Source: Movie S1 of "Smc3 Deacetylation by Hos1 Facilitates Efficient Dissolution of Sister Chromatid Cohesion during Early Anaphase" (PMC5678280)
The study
The authors ask whether Hos1, an enzyme that removes acetyl groups from the cohesin subunit Smc3, has any immediate role in anaphase. They deplete Hos1, or the cohesin regulator Wpl1, with an auxin-inducible degron and compare these cells with controls.

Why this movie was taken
It is the control, a cell wild type for Hos1 and Wpl1 (strain T11219, no degron tag), released from G1 arrest into medium with the auxin NAA, like the depleted strains. Single panel, live imaging at 25°C, z sections projected to two dimensions. Blue: histone H2B (Htb2-CFP), chromosomes. Red: both the spindle pole bodies (Spc42-mCherry) and the myosin ring at the bud neck (Myo1-mCherry). Original images are 2 min apart, shown at 3 per second, so many file frames may be repeats or blends. No clock or scale bar is visible in the frames supplied.

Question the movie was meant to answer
How do the chromosomes, spindle poles and myosin ring change over time in a control cell, and with what timing?

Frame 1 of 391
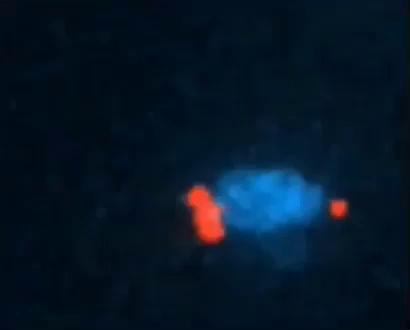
This budding yeast cell is at or just before anaphase, with its replicated genome still in one undivided nucleus. Yeast divides its chromosomes inside an intact nuclear envelope, on a spindle strung between two spindle pole bodies (SPBs) embedded in that envelope, and must deliver one set through the narrow bud neck. Cohesin holds the sister chromatids together until separase cleaves it. The spindle then elongates, and the myosin ring constricts at the neck once mitotic exit allows. Smc3 is acetylated in S phase and deacetylated by Hos1 in anaphase, so the study asks whether losing Hos1 hinders sister separation. With no degron tag here, NAA has no intended target, and this cell sets the normal timing.

Htb2 marks a single chromatin mass abutting the neck, where Myo1 forms a thick bar, as expected for an unconstricted ring seen edge-on. One Spc42 focus lies at the far end of the nucleus. The second SPB is probably at the neck, merged with the ring because both carry mCherry; the bar's upper lobe could be this pole or simply the ring's edge. If so, the spindle already spans the nucleus along the mother–bud axis. The nucleus is presumably still in the mother, though no cell outline confirms which side is the bud.

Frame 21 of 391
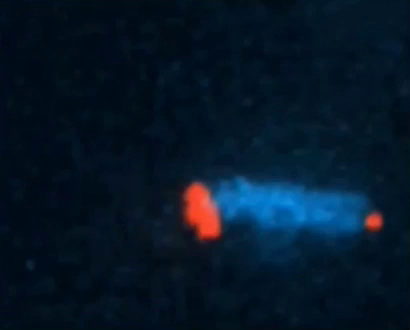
The cell has probably entered anaphase, with its spindle elongating and drawing the chromatin out along the mother–bud axis. In a single acquisition step (about 2 min), the distal Spc42 pole moves about 30% farther from the neck, and the Htb2 mass becomes longer, narrower and slightly dimmer per area while its near end stays at the ring. That is stretching more than drift of the whole nucleus, though a tilted nucleus levelling out could add apparent length in projection. The likely trigger is separase cleaving cohesin, which lets spindle motors and microtubule growth push the poles apart. Chromatin now reaches almost to the distal pole, as expected if centromeres lead and the arms trail.

Htb2 is still continuous, so the sister sets are not resolved. The neck-side pole remains hidden against Myo1, so true spindle length cannot be read. The ring has not narrowed, which fits constriction awaiting mitotic exit.

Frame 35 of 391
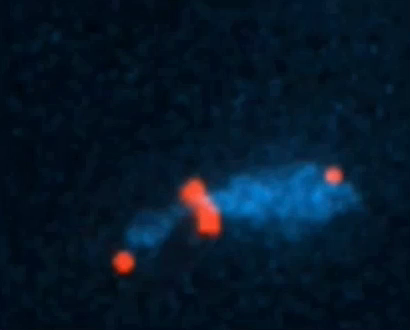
The spindle has now driven one pole through the neck, confirming anaphase. Over two acquisition steps (about 4 min), the nucleus first stretches further and develops a shallow waist while its distal pole moves deeper into the mother. In the next step the second Spc42 pole appears well inside the other compartment, almost certainly the bud: it is about 1.5 times brighter than its partner, and in other work the pole brighter for Spc42-mCherry is taken as the old one (PMC4450052), which the bud normally inherits (PMC7470843). The mother pole retreats toward the neck, leaving some chromatin behind it, so the spindle is translocating as well as elongating. Dynein at the bud cortex, pulling on astral microtubules, probably adds this shift, though nuclear tilt may exaggerate it.

Only about a tenth of the Htb2 signal trails the bud pole, and it still connects through the neck to the larger mother mass. Centromeres presumably lead, with the long arms still to be drawn through. That bridge is normal mid-anaphase here, not a separation failure.

Myo1 now shows two lobes with chromatin between them, but still spans its former width, so no constriction is evident. The upper lobe persists after the pole has left, so it was probably ring edge, not the hidden pole.

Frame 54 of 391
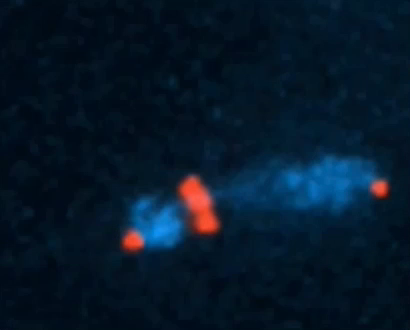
Chromatin is being threaded through the neck into the bud, and the sister sets are still joined. One step (about 2 min) after the last note, about a fifth of the Htb2 signal lies on the bud side; by the next step it is about a third, gathered into a compact, brighter mass beside the bud pole. The mother set stretches into a tail that still reaches the ring, so arms on the bud side have probably recoiled toward their centromeres while other regions remain linked across the neck. In other budding yeast work, chromosome arms stretch and recoil region by region from centromere to telomere, with residual cohesion resisting and condensin driving the recoil (PMC2938479). Late-segregating rDNA could lie in the tail, but nothing here marks it.

The Spc42 poles separate by about a tenth over these steps. The mother pole moves away from the neck as the bud pole edges back, so the earlier shift toward the bud was temporary, perhaps because cortical pulling now favours the mother side.

Myo1 keeps its full width, so the passage stays open while chromatin crosses.

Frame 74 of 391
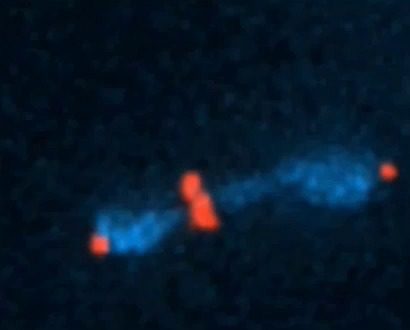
The spindle is still elongating, and chromatin still bridges the neck. Over two steps (about 4 min), the Spc42 poles separate by nearly a fifth, mostly in the second step. First the bud pole swings sideways and deeper into the bud while the mother pole slips back toward the neck; then the mother pole moves outward and the bud pole swings back. After the first swing the line between the poles runs along the very edge of the ring, so the spindle or the nucleus around it probably bends at the neck. Cortical pulling on astral microtubules probably repositions the spindle, while sliding and growth of midzone microtubules lengthen it, though changing tilt could exaggerate the gain.

The bud set now holds about two fifths of the Htb2 signal. It is drawn out again, with a taper toward the neck facing a matching mother tail, while most mother chromatin gathers near its pole. The tails probably contain late-segregating arms, perhaps including rDNA; Myo1 hides the stretch between them, but their alignment suggests one continuous strand.

Myo1 becomes more clearly lobed yet keeps its full span, so constriction has not visibly begun and the passage remains open for trailing chromatin.

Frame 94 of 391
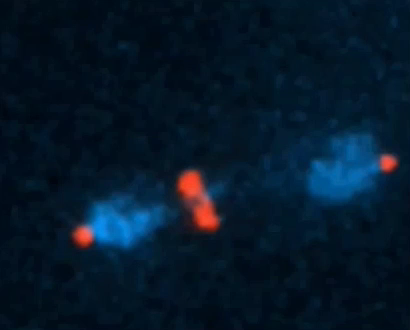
The chromatin bridge is thinning as the last arms are drawn toward both poles, but it still spans the neck. Over two steps (about 4 min), the mother Htb2 tail thins between the main mass and a faint patch near the ring, then fades further, leaving weak signal beside Myo1; the rest stays gathered next to the mother pole. The bud set follows its pole and keeps a faint taper reaching toward the neck, so the sisters are not yet separated. Nearly half of the Htb2 signal is now in the bud, so what remains in the neck is only a small trailing fraction. Condensin-driven compaction and release of the last sister linkages probably let the arms shorten.

The Spc42 poles separate by only about 5%, mostly in the second step, so elongation is slower than in the previous interval. The bud pole's sideways swing also reverses, consistent with shifting astral pulls.

Myo1 dims between its lobes but still spans its full width: the ring waits while chromatin clears.

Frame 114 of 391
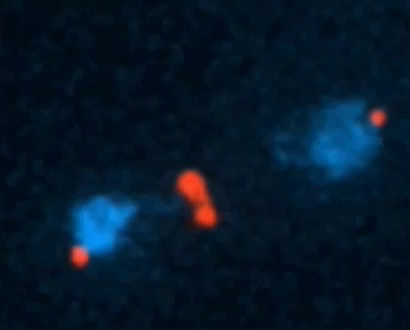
Trailing chromatin has now left the mother side of the neck, while a last thin strand still reaches it from the bud. After one step (about 2 min), a faint Htb2 strand still runs between Myo1 and the mother set. After the next, that strand is gone from beside the ring and only a dim lobe trails the mother set, whereas the bud set, shortened into a brighter, compact mass, still sends a faint thread to the ring. The last linkage has probably been released or drawn through toward the bud, with recoil and compaction gathering the rest. Each compartment now holds about half of the Htb2 signal.

The Spc42 poles separate by only about 5% more, but in the second step they swing in opposite directions, and the line between them still crosses the neck. That suggests an intact, stiff spindle pivoting in the ring under astral pulls, not yet disassembled.

Myo1 keeps its span, so constriction has not begun.

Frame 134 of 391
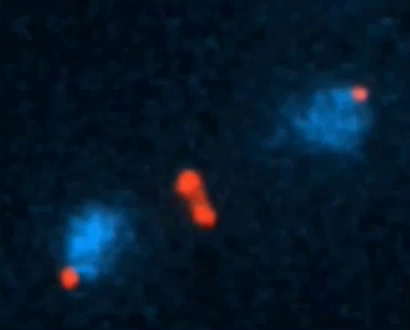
The last visible chromatin arms on the bud side have now cleared the neck, so the sister sets are probably separate. After one step (about 2 min), the bud Htb2 set is drawn out into a clear taper toward the ring. By the next step the taper is gone and the set is a rounded mass beside its pole. Final sister linkages probably resolved here, letting condensin-compacted arms retract, though a very thin thread would be too dim to see. The mother set keeps only a faint fringe facing the neck.

The Spc42 poles gain only about 5%, mostly in the second step. The mother pole swings sideways, then partly back, while the line between the poles keeps crossing the neck, which suggests an intact spindle still pivoting there.

Myo1 is unchanged in width, roughly 24 min after elongation began, so chromatin clearance precedes visible constriction.

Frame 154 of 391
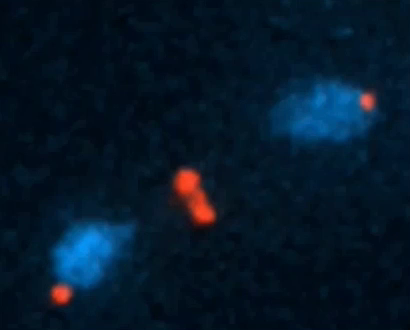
The sister chromatin sets stay apart while the spindle keeps lengthening slowly, so this cell is probably in late anaphase, still before mitotic exit. The Spc42 poles gain about 5%, spread evenly over two steps (about 4 min), almost all of it from the bud pole moving deeper into the bud. The line between the poles still passes through the neck, consistent with an intact midzone.

The bud Htb2 set first stretches toward the neck, then gathers into a rounder mass with a small, faint point on its neck-facing side. The mother set loses its loose fringe and becomes a broad, blunt-edged mass behind its pole. No Htb2 is visible between either set and the ring in either step, which supports separation, though an undetectably thin thread remains possible. The point may be a last arm recoiling, or chromatin filling the funnel where the still-closed nuclear envelope probably narrows into its bridge through the neck.

Myo1 keeps its span about 28 min after elongation began, so constriction has not visibly started.

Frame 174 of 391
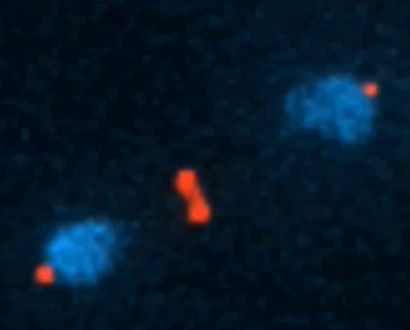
The cell remains in late anaphase, with both sister chromatin sets drawing in behind their poles on a spindle close to its final length. The Spc42 poles gain only 3–4% over two steps (about 4 min), so elongation has nearly stopped. The bud pole swings sideways mainly in the first step, and the mother pole moves outward and then shifts sideways. The line between them still crosses the ring, so the spindle is probably intact and still being repositioned by astral pulls.

The bud Htb2 set loses its neck-facing point, becoming an elongated oval and then a rounder mass. The mother set briefly tapers toward the neck before rounding too. This fits the last arms retracting and compacting without reconnecting, although nuclear rotation could also change these outlines.

Myo1 looks slightly shorter, with smaller lobes, about 32 min after elongation began. This could be the first constriction or a small tilt of the ring; a sustained decrease is needed to tell.

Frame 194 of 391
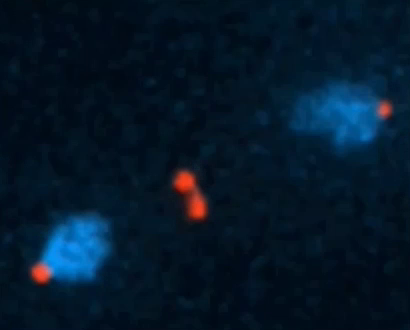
The cell appears to be near the end of anaphase, with the spindle at its full length and the myosin ring probably starting to constrict. The Spc42 poles gain only 1–2% over two steps (about 4 min), within measurement error. They still swing sideways, the mother pole mostly in the second step, while the line between them still crosses the ring. That fits an intact spindle steered by astral pulls, but with no microtubule marker the midzone itself is unseen.

Myo1 shortens by about a tenth, almost all in the second step, when it also loses about a fifth of its signal and dims between its lobes. Coming after the slight decrease in my last note, this makes early constriction likely, about 36 min after elongation began, since ring tilt would not dim it. In other budding yeast cells, Myo1 rings began constricting within about a minute of spindle disassembly (PMC4957831), so the midzone may be close to failing or already broken.

Both Htb2 sets stay clear of the neck. The bud set narrows to a wedge at its pole, as expected if centromeres remain tethered there, while the mother set becomes longer and more diffuse, probably as its nucleus turns with the pole.

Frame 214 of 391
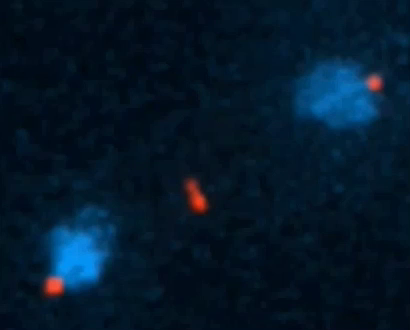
The cell has started cytokinesis: the myosin ring is now clearly constricting. Over two steps (about 4 min), Myo1 shortens by about two fifths as both edges move inward, it loses about half its signal, and its two lobes close to little more than half their former spacing. Most of the narrowing happens in the second step, about 40 min after elongation began. Ring tilt alone is unlikely after several steps of decrease, so my tentative call of early constriction looks right. Mitotic-exit signalling has probably licensed the ring, with actomyosin and septum growth closing it together.

The Spc42 poles keep their separation within measurement error but swing in opposite directions, by about 7° in total, and the line between them still crosses the ring. This looks like an unbroken, pivoting spindle, yet in about 95% of wild-type cells followed with tubulin the spindle disassembled before Myo1 constricted (PMC4957831). The midzone may therefore already be broken, with astral microtubules holding the poles apart; Spc42 alone cannot tell these apart.

Both Htb2 sets remain far from the ring, about 16 min after the last visible bud-side arm cleared. The bud set brightens near its pole, leaving a faint neck-facing fringe that is possibly looser nucleolar chromatin, while the mother set rounds up.

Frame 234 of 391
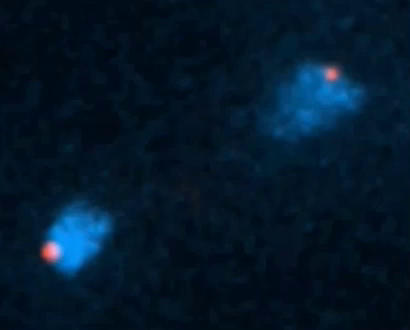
The cell is leaving mitosis: the two poles are no longer held apart by a straight spindle, and the myosin ring completes its contraction and disassembles. In the first step (about 2 min), the Spc42 poles come about 6% closer, and the line between them no longer passes through the ring. In the next step they approach by another 7% and fall farther off that line. Early in anaphase the line also brushed the ring's edge, but then the poles were moving apart; shortening and sideways drift together make spindle breakdown likely. Mitotic exit probably lets the midzone come apart, freeing each pole to drift and pivot with its own nucleus. The break itself may have come a few minutes earlier, since the poles report it only once they drift.

Myo1 first closes from two lobes to a single short bar, about a quarter to a third shorter, then falls to a barely visible trace about 44 min after elongation began. The poles keep their mCherry signal, so bleaching or lost focus is unlikely. Membrane closure itself is not visible.

No Htb2 lies at the closing neck. The mother set spreads out more loosely and the bud set's neck-facing fringe fills in, perhaps through early decondensation or nuclear rotation.

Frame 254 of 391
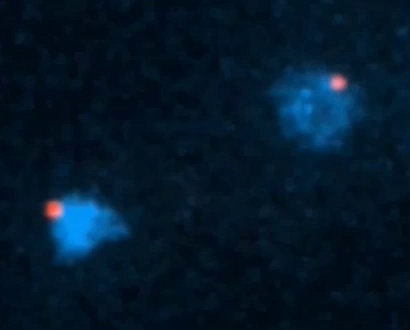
The two sister nuclei now behave independently, which strengthens the case that the spindle has broken down. Over two steps (about 4 min), the Spc42 poles come a further 6% or so closer. The bud pole swings well to one side in both steps while the mother pole shifts little, and the line between them passes still farther from the neck. Astral microtubules probably turn each nucleus separately, now that no midzone couples them.

At the neck, Myo1 gathers into one faint dot, then fades to a barely detectable trace about 48 min after elongation began, so ring disassembly is nearly finished. That fits a final remnant at the closing site, although abscission and septum completion are not labelled.

The mother Htb2 set becomes rounder, dim and mottled, and covers about a tenth more area than during ring closure, as expected for a nucleus beginning to expand. The bud set stays brighter, with a faint crescent opposite its pole that gathers into a blunt point. In yeast the nucleolus lies opposite the SPB, so this may be looser rDNA-associated chromatin. Neither set reconnects across the neck.

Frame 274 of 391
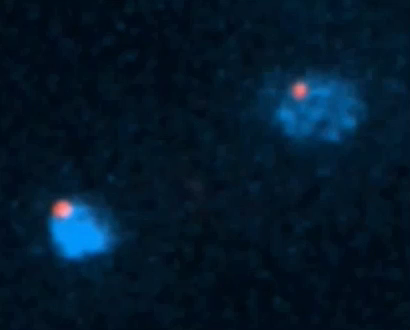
The sister nuclei continue to reset for G1 independently, and each probably now positions its own pole. Over two steps (about 4 min), the Spc42 poles come about 15% closer, mostly in the first step, because the mother pole sweeps around its nucleus from the far side toward the side facing the bud. The nucleus itself hardly shifts, so it probably rotates under pull from astral microtubules. In haploid yeast these often orient toward the old division site, where the next bud tends to form.

The bud pole first moves over its chromatin, then partly back. The mother Htb2 set becomes oval and more patchy, which fits loosening chromatin, although its area no longer grows. The bud set stays compact and bright; its blunt neck-facing projection shrinks to a stub, then disappears. A faint Htb2 zone now lies beside the bud pole rather than opposite it, which weakens my nucleolar reading.

Only a barely detectable Myo1 trace remains at the old neck, and chromatin does not re-enter it.

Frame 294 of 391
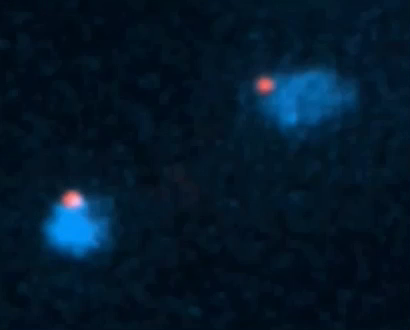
The mother's nucleus is being pulled about by its pole, consistent with astral microtubules searching the cortex in early G1 after spindle breakdown. In the first step (about 2 min), the mother Spc42 pole moves toward the bud and sits at the tip of the chromatin, which stretches out behind it. In the next step the pole moves back and sideways, and the Htb2 mass shortens and broadens. The Spc42 poles therefore come nearly a quarter closer, then separate by about 9%. Centromere tethering to the pole probably transmits the pull, and relaxation follows when it weakens, though rotation in depth could mimic some of this.

The bud pole shifts only slightly along its chromatin, which stays compact and bright. The mother set carries about the same total Htb2 signal as the bud set but spreads it over roughly 40–50% more area. The mother nucleus is therefore probably larger or its chromatin looser, with no further loosening in this interval.

A barely detectable mCherry trace persists near the old neck, probably the last remnant of the ring. No ring reforms and no chromatin re-enters.

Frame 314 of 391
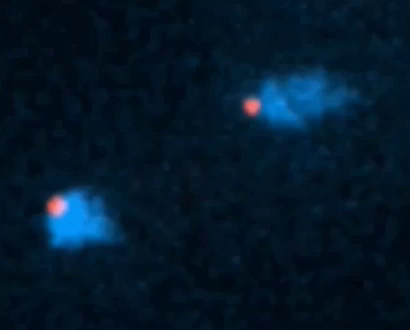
The mother's nucleus is pulled toward the bud again, so its pole moves back and forth rather than settling. In the first step (about 2 min), the mother Spc42 pole slides back over its chromatin, and the poles separate by nearly a fifth. In the next, it returns to the bud-facing side and sits just beyond the Htb2 mass, which trails a tail behind it, and the separation falls back to about its starting value. Without a midzone, this probably reflects astral microtubules intermittently capturing and losing the cortex, with centromere attachment passing on the pull, although nuclear rotation could contribute.

The mother Htb2 set first becomes a mottled oval with darker gaps, then narrows again behind the pole, so its texture follows the pulling more than any steady decondensation. The bud pole moves to the far side of its chromatin, which forms a neck-facing wedge opposite the pole. This modestly revives my nucleolar reading, but nuclear deformation would look similar.

No Myo1 ring reforms, and chromatin remains clear of the neck about 60 min after elongation began.

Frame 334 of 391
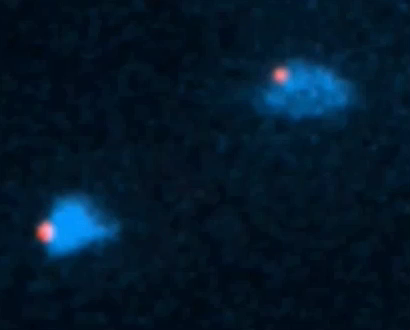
The mother's nucleus relaxes as its pole lets go of the bud-facing side, another swing in the early-G1 back-and-forth. Over two steps (about 4 min), the Spc42 poles move apart by about 10% and then 17%, too far for this to be one spindle elongating again, since each pole moves with its own nucleus. The mother pole first slips back against the chromatin, then climbs to its flank, while the drawn-out Htb2 tail shortens into a mottled oval. Astral microtubules on the neck side have probably lost their cortical grip, letting the tethered chromatin spring back.

The bud nucleus appears to turn as a unit. Its pole shifts along the far side while the neck-facing Htb2 point swings the opposite way, so their axis rotates by roughly 30° with little change in length. A point that stays opposite the moving SPB strengthens my nucleolar (rDNA) reading, though no nucleolar marker confirms it.

Myo1 does not reassemble, and chromatin stays clear of the neck about 64 min after elongation began.

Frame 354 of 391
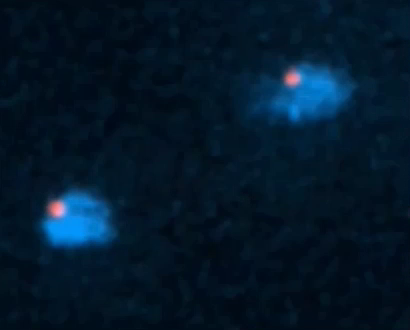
Both sister nuclei keep turning with their own poles. In the first step (about 2 min), the bud Spc42 pole moves along its chromatin and slightly inward, while the neck-facing Htb2 point dims and the pole-to-point axis turns by about 25°. In the next step the pole stays put, the point disappears, and the Htb2 set becomes rounder, with dim gaps beside a still-bright half. The bud set keeps its area and overall brightness, so rotation in depth explains this better than decondensation, and loss of the point leaves my nucleolar reading unsettled.

The mother pole slides away from the bud and then most of the way back, so the Spc42 poles separate by about 4% and then approach by about 8%, as expected if astral pulls remain intermittent. A faint Htb2 extension faces the bud in both steps but no longer trails or leads the pole, so it is probably loose chromatin, not a pulled tail.

No Myo1 ring reforms about 68 min after elongation began.

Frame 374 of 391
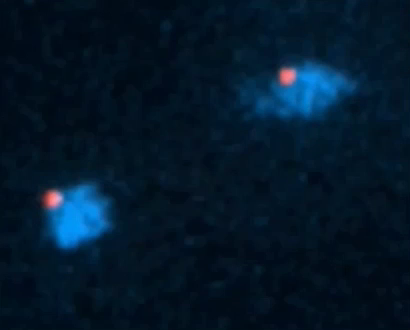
Both nuclei stay in an early-G1-like state, each turning with its own pole, and the mother pole barely moves in this interval. Over two steps (about 4 min), the Spc42 poles stay within about 2% of their starting separation. The mother pole slips slightly toward the bud and most of the way back, much less than its earlier swings, so no strong astral pull acts on it just now; two steps are too few to show a lasting change.

The bud nucleus changes more. Its pole first shifts outward, then sideways to a corner of the chromatin, while the brightest Htb2 turns in the same direction, suggesting rotation as a unit. The earlier dim gaps partly fill, then a small one appears roughly opposite the pole, again without a change in area. A nucleolus there remains possible.

The mother set stays dimmer per area than the bud set, mottled and extended toward the old neck, as expected for loose interphase chromatin. Each nucleus shows one Spc42 focus, although adjacent duplicated poles would not be resolved. No Myo1 ring marks a new bud about 72 min after elongation began.

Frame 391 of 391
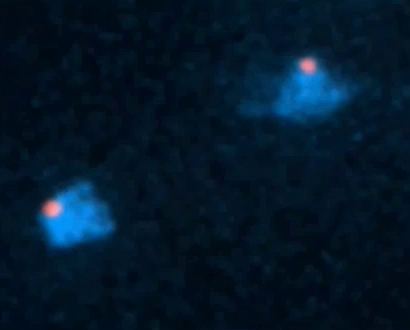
The movie ends with both nuclei in an early-G1-like state, still turned independently by their poles. Over two steps (about 4 min), the Spc42 poles separate by about 14%, then approach by 3%. The mother pole moves away from the bud, then sits at the tip of a wedge of Htb2, as expected if astral microtubules still pull intermittently on tethered centromeres.

The bud pole moves along its nucleus, then inward over Htb2. A dim area away from the pole partly fills, leaving a patchier set with unchanged area, so rotation is the simpler reading. A faint mother extension persists, but no chromatin bridges the old neck.

No new Myo1 ring appears about 76 min after elongation began. In this control, visible chromatin cleared the neck by about 24 min after elongation began, clear ring constriction followed at 36–40 min, and the poles began to drift together by 42 min, by which time the spindle had probably broken down. The ring was a trace by 44 min and nearly undetectable by 48 min, so segregation preceded neck closure.

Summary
Budding yeast segregates its chromosomes inside a closed nucleus, through a narrow neck, then closes that neck. Times here run from the first image at ten file frames per 2-min step. The spindle was already elongating by about 2 min, presumably after separase cut cohesin, and one Spc42 pole stood inside the presumed bud by 6 min. That pole stayed the brighter one, as expected for the old pole that buds inherit (PMC4450052, PMC7470843). The bud's share of Htb2 rose from about a tenth at 6 min to a third at 10 min and a half by about 22 min. Trailing arms stretched and recoiled; the last strand left the mother side of the neck near 22 min and the bud side near 26 min. Elongation nearly stopped by about 34 min. Myo1 narrowed slightly at 32–36 min, dimmed and narrowed from 38 min, and was clearly constricted by 42 min. From 44 min the poles approached each other and fell out of line with the neck, so the spindle had probably broken down by then. Myo1 was a trace at 46 min and barely detectable by 50 min. Until the end (about 78 min), each nucleus turned with its own pole, and no new ring formed.

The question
The movie answers this clearly for the order of events in one cell, and partly for timing. Poles separated and entered both compartments (frames 21–35), chromatin cleared the neck (frames 114–134), the ring constricted (frames 194–223), the poles drifted together (frames 223–234), and the ring disappeared (frames 234–254). From early elongation, visible clearance took roughly 24 min, clear constriction 36–40 min and ring loss 44–48 min. Each time carries at least 2 min of uncertainty; anaphase onset is inferred from shape, Myo1 could hide a thin chromatin thread, and without tubulin the spindle's break is dated only by when the poles drift. One control shows no cell-to-cell variation and cannot test Hos1; that needs the depleted strains.

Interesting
1. Chromatin stretched and recoiled repeatedly before clearing, about 12–16 min ahead of constriction. In other yeast work residual cohesion causes stretching and condensin drives recoil (PMC2938479). Late linkages, perhaps at rDNA, could set the clearance time, with the gap a safety margin. The repeats are clear; the cause is a guess. Test: tag rDNA and a telomere, image faster, and inactivate condensin or topoisomerase II.

2. The poles held their separation until 42 min, although the ring had been narrowing since about 38 min. Tubulin imaging elsewhere puts spindle disassembly about a minute before Myo1 constriction (PMC4957831). Either the midzone broke earlier and astral pulls held the poles apart, or the ring closed on a late spindle and helped cut it. A cell in a companion movie shows the same lag. The lag is clear, the cause open. Test: image tubulin with Myo1, and block ring closure or delay spindle disassembly.

3. After breakdown, the mother pole repeatedly swung toward the bud side, sometimes with chromatin trailing, while the bud nucleus mostly turned. The two sets carry about equal Htb2 signal, but the bud's occupies about a quarter less area throughout, so the bud nucleus is probably smaller or more compact. No steady decondensation follows in either. The area difference is clear in projection; the bud signal is partly saturated and focus could contribute. Test: label tubulin and the nuclear envelope, remove dynein or Kar9, and measure Htb2 in three dimensions.

